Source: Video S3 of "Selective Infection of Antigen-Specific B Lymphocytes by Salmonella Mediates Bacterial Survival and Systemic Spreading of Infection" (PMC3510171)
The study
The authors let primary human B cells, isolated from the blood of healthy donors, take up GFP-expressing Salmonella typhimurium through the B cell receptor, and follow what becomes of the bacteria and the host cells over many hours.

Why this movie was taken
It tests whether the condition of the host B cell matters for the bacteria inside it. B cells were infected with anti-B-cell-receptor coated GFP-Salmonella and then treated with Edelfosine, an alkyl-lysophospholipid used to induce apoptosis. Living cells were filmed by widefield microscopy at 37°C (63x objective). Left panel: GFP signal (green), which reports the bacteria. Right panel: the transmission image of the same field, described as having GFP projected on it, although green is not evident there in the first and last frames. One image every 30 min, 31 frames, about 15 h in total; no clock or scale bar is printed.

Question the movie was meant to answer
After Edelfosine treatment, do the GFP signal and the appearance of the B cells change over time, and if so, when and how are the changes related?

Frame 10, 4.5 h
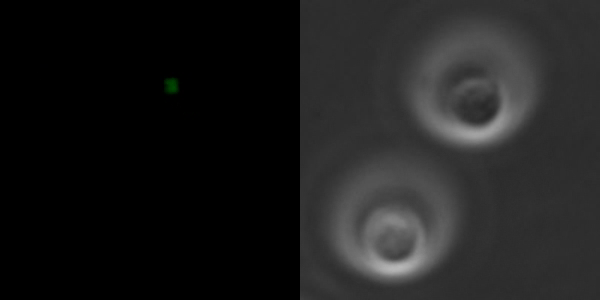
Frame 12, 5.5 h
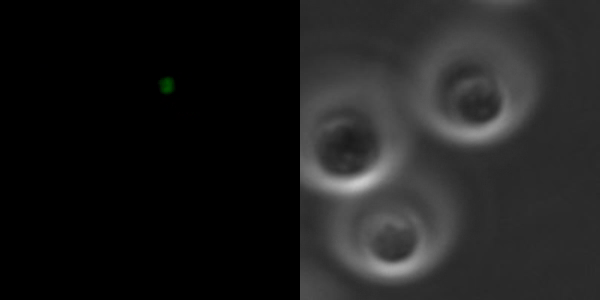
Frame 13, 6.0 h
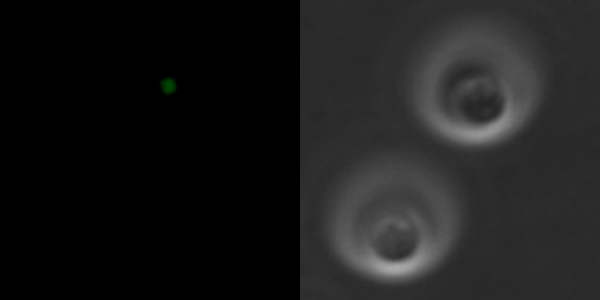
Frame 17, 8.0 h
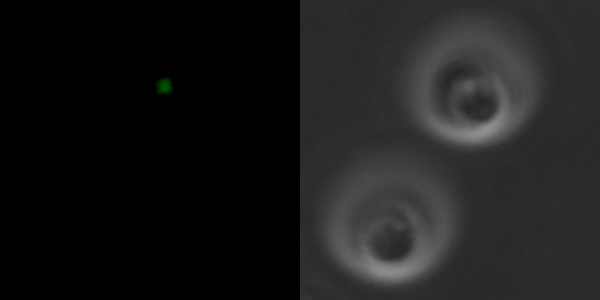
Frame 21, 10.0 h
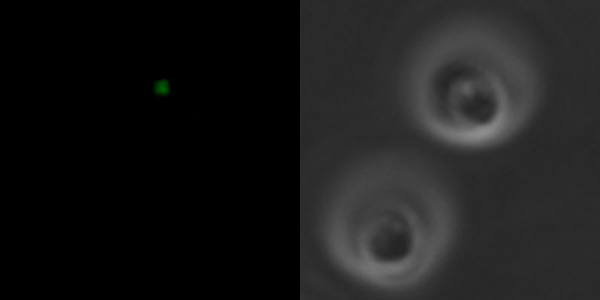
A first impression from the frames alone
The dark crescent may be bacterial mass, or a bacterial niche, present before its GFP appears. Frames: a dark patch separated from the main core is visible on this flank from about 4.5 h. The weak second GFP focus at 11.5 h appears over it, it thickens to a point at 13.0 h, and it resolves into dark rods by 13.5 h. The later rods and the free body at 2.0-2.5 h are also dark in transmission. Inference: the crescent could contain poorly fluorescent Salmonella that grew unseen and then made or matured GFP, which would explain the too-fast GFP rise. The notes read it as nucleus or tilt. Another option is a cytoplasmic space into which the bacteria later grew.

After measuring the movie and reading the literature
Dark crescent precedes bacteria but is probably host
In one dying B cell a dark crescent forms hours before Salmonella multiply, and the bacteria later grow into one end of it; it looks more like part of the dying host cell than hidden bacteria, but no stain was used that could prove this.

A B cell treated with Edelfosine carries one small GFP spot for about eleven hours and then fills with bright rods. A dark crescent precedes the rods on the flank where they emerge. Is it hidden bacteria, or a space they later enter? The decisive test, a nuclear dye plus a bacterial label independent of GFP, was not done, and this is one cell in the only Edelfosine movie.

The crescent is real. It begins as a thin arc at 3.0-3.5 h, reaches 0.85-0.90 of background by 5.5 h and persists to 11 h. The bacteria that can be seen lie beside it: the GFP spot overlaps it by 0 of 198 pixels and sits on a bright granule.

At 11.5 h a second GFP focus appears on the crescent's lower-left end. In the same frame the dark area jumps by 162 pixels, against a usual frame-to-frame spread of 16, with no jump in either cell's core. Darkness and fluorescence arrive together there. The upper arc, which darkened first, never gains more than a trace of GFP and fades as rods spread. Had it been bacterial mass, it should have lit up or stayed dark, unless the bacteria moved. Its earlier frame-to-frame changes follow both cells' cores rather than GFP, which fits host or optical change.

Several results go the other way. While the crescent forms, GFP triples, from 3.0 to 5.5 h, and over 4.5-11 h darker crescent goes with more GFP (rho -0.73). Refocusing or early growth could both do that. The neighbouring GFP-negative cell has no equally dark crescent, and its matching sector stays bright. Two of four dark free bodies show no displayed GFP and the other two only a weak displaced signal; the GFP floor is clipped to zero, so absence of green is not absence of bacteria.

My reading is a host region, peripheral cytoplasm or rim with phase shading, into which bacteria grew (about 65%); hidden bacteria about 12%, pure optics about 15%, nucleus about 8%. Vacuole exit is inferred only.

The paper prints the 6 h frame with the crescent, counts one bacterium and reports expansion after apoptosis, without discussing the crescent. Its electron micrograph shows bacteria in phagosomes in the strip between nucleus and membrane. Vacuolar versus cytosolic growth is described in HeLa cells, and non-replicating Salmonella in B cells. What remains new is the order and place in one cell.

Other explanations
1. Weakly fluorescent or dark Salmonella filling the crescent before 11 h (about 12%). For: absent from the GFP-negative cell; forms as GFP rises 3.0-fold (3.0-5.5 h); later rods are dark; 2 of 4 dark free bodies (1.5, 3.5 h) have no displayed GFP and the other 2 (2.0, 2.5 h) only a weak, displaced signal, so dark bodies can be GFP-invisible, or had moved between exposures; GFP floor is clipped to 0. Against: smooth arc without visible rods, upper arc never lights and fades, dark area and GFP step together. 2. Focus, tilt or rounding shading (about 15%). For: halo and sharpness decline in both cells and changes shared with both cores. It could also explain the early GFP rise by refocusing. Against: stable place for 6 h; not in the lower cell; the 11.5 h step is absent from both cores. 3. Nuclear lobe or condensed chromatin (about 8%): not excluded without a dye. The fast GFP rise after 11 h does not require hidden bacteria: clipping, saturation, refocusing or GFP brightening on leaving an acidic vacuole could inflate it (inference, not tested).

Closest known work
Nearest: PMC3510171 (opened; source) reports Salmonella growth in this apoptosing B cell. What is left as new is only the place and order: a dark crescent first, then outgrowth into one of its ends, in one cell. PMC3374820 (opened, passages): live imaging of HeLa cells, modest vacuolar growth against cytosolic hyper-replication, with dextran as vacuole marker; same kind of switch as my inferred one, but different cells and with the marker lacking here. PMC12130668 (opened, passages): non-replicating Salmonella in mouse B cells by fluorescence dilution with constitutive mCherry; no drug-induced host death. PMC3882239, PMC11957546 (not opened, abstract openings only): cytosolic Salmonella in epithelial cells and macrophages. Searches found no paper on a dark crescent as unseen bacteria.

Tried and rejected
Cross-correlating GFP with rods gave about 302 px in frames 28, 30, 31 (with a -16 px vertical offset in 28) and failed in frame 29; the 300 px panel width was used. Difference images at 11-12 h are dominated by halo shading in both cells, so fixed masks and polar profiles were used. Transmission contrast in S1 and S2 not comparable because of display black level. No duplicate frames. My first draft called GFP flat during crescent formation; that holds only after 5.5 h and is corrected. The claim that slow darkening follows the lower cell was retested on first differences and held, but the same-cell core follows too.

